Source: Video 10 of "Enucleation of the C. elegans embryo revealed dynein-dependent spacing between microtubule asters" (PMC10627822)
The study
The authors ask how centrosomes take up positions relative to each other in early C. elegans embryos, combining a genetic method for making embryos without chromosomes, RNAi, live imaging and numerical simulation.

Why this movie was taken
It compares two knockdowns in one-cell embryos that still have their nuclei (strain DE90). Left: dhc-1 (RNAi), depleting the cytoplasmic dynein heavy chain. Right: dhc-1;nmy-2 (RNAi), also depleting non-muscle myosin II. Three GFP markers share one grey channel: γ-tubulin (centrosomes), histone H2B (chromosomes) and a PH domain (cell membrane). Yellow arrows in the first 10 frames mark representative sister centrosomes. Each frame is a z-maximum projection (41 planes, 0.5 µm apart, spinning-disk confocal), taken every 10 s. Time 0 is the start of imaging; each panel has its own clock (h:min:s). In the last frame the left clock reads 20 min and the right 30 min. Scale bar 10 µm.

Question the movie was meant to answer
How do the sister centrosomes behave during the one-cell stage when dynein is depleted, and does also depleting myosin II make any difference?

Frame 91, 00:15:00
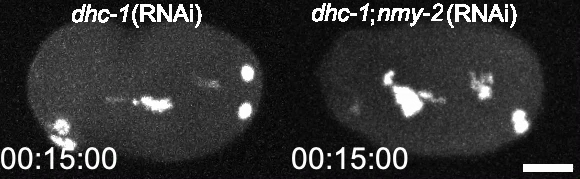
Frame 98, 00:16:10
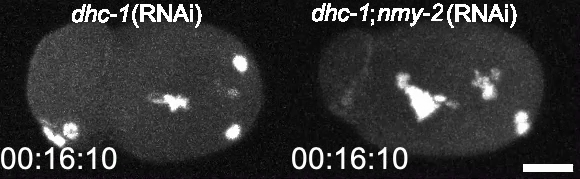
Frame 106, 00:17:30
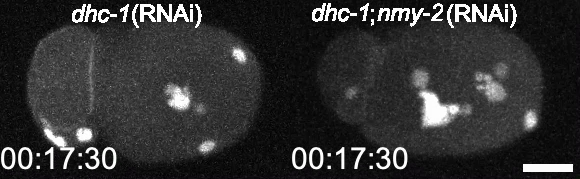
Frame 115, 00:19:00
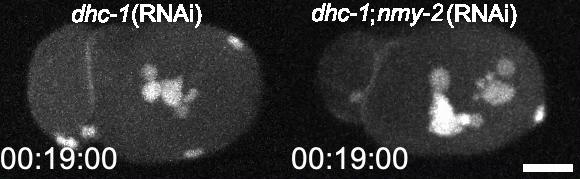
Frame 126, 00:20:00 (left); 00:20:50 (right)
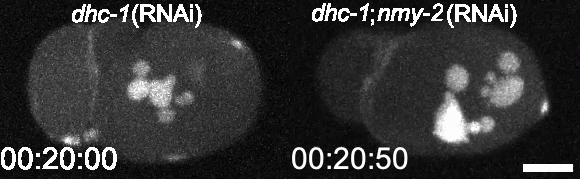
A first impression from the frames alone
A histone body on the anterior flank slides posteriorly toward the septum while the centrosomes slide anteriorly. Between about 14:30 and 18:50 the small round histone body leaves the neighbouring bright bodies, which stay near the anterior end. It moves roughly 5 to 6 µm along the flank to the base of the septum, then nearly stops. Centrosomes on the other side of the septum move toward it over the same period. Convergence from both sides is what cortical flow into a furrow predicts, and pushing between the two asters would not easily move a body on the far side. This gives the movie an unplanned tracer of flow, which is otherwise not imaged. Whether the body is inside the cortex or a polar body outside it is not known.

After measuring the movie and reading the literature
Polar body slides into an off-centre division furrow
In 2 of 2 filmed worm embryos lacking dynein, a small discarded cell (a likely polar body) on the embryo's front flank slid about 4 to 6 micrometres into the newly forming division furrow and stopped there; what carried it was not tested.

What is missing comes first: nothing here images the cortex, the z-stack is not available, and the double knockdown has no usable body. The cause of the movement, and its dependence on myosin, are therefore untested.

The movement is real. The body travels 5.6 µm along the anterior flank in three minutes (frames 91-109) and then stops at the septum, moving 0.4 µm in the next two. Position noise is about 0.04 µm, and the embryo's tips are still during the run. The left panel freezes after frame 121, so the reported end at 126 is not data.

The first reader left open whether the body is inside the cell. By frames 107-112 the membrane marker closes around the anterior cell with the body outside it, in the cleft between the daughters. It stays round and uncondensed while the zygote's nuclei condense. It is most likely the second polar body; that identity is inferred.

The same sequence appears in the other dhc-1 movie, an enucleated embryo: about 8 µm anterior, then about 4.5 µm back to the septum, at one frame a minute. That makes 2 of 2 dhc-1 embryos. In 0 of 4 embryos with dynein was a polar body seen reaching the furrow, but their furrows are far away, so this is weak.

Several measurements speak against a simple flow reading. The neighbouring bright bodies first move about 2 µm away from the furrow, then 4 µm toward it. The body also moves at other times: about 4-5 µm posteriorly during pseudocleavage and 8 µm anteriorly before cytokinesis. The anterior tip advances 3.6 µm and the septum shifts forward to meet the body. The speed, 1.9 µm/min, is well below published cortical flow. The body dims at the end, so movement in z is possible.

Surface flow into the furrow remains the best explanation, at about 60%; passive rolling into the cleft as the cell changes shape is the main rival, at about 30%. Neither establishes what moved the centrosomes on the other side of the septum.

The source paper already attributes the centrosome movement to myosin-dependent flow coupled to cytokinesis, and its Fig 6A shows the displaced body without comment. The nearest work opened maps convergent cortical flow in 93 first divisions. I found no report using a polar body as tracer. This is a modest new case of a known process in two embryos.

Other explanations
(a) Passive shape change: the anterior cell rounds up, the tip advances about 3.6 µm and an external body rolls into the cleft as the furrow itself shifts. About 30%. For: tip movement and septum shift are measured. Against: the tip is still during the 5.6 µm run. Not separable from flow without a cortical marker.
(b) Rotation of the embryo, or a change in z, projected as sliding. About 8% as the main cause. For: the body and the pair dim late. Against: rotation about the long axis would mainly change y, whereas the run is almost all along x (5.3 of 5.6 µm).
(c) A cytoplasmic micronucleus moved by internal flow or microtubules. About 2%. Against: it lies outside the cell outline and does not condense.
(d) Text overlay, drift or splicing: excluded for the body over f70-121. It is clear of the clock text, the tip is fixed after f91, and no repeated frames occur before f121.
(e) Pushing between asters as the cause of the centrosome movement: not tested by this body. Movement anterior to the septum does not show what moved the centrosomes posterior to it.

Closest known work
Nearest: PMC6063732 (opened by passages), a 93-embryo map of cortical flow in the first C. elegans division; cortex between ring and poles flows toward the ring and the poles expand. It used myosin::GFP in embryos with dynein and no polar body. What is left as new is only that a polar body ends in the furrow in 2 of 2 dhc-1 embryos, after an anterior slide.
PMC6803361 (opened by passages): opposing flows from both poles to the equator at 6-6.5 µm/min, and rotational flow in compressed embryos. Polar bodies not reported as tracer in the passages read.
PMC7401816 (opened by passages): bidirectional cortical flow toward the equator; dynein suppression delays furrowing. Has a dhc-1 (RNAi) case; a polar body is only labelled. It cites Dan 1954 for cortical flow, which I did not check.
PMC9799973 (opened by passages): dhc-1 depletion keeps centrosomes posterior and enhances ECT-2 asymmetry; anterior-directed flows accompany polarization and cytokinesis. Fits the anterior slide and displaced furrow.
PMC5117871 (abstract opening only): cortical flow aligns actin at the furrow.
Two searches for polar bodies as movement markers found no direct report; they cover only open titles and abstracts.

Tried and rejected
Drift: rejected, both tips are still after f91. Repeated frames: none in the left panel before f121; all later frames are frozen. Text overlap: affects the bright pair, not the body. Myosin dependence from the right panel: the only candidate is a faint speck that ends up in membrane signal, so not usable. Automated thresholding of the V1 polar bodies failed. A peak tracker showed the outer polar body of the emb-27 embryo fixed and the inner control body moving about 2-3 µm with noisy late positions; used only qualitatively. The V7 tracker jumped to another bright object after f90 and was not used beyond that; its late flux includes septum signal. Dimming at the septum is seen in both dhc-1 embryos but may be exit from the z-stack; not interpreted. Published flow maps were not compared point by point.

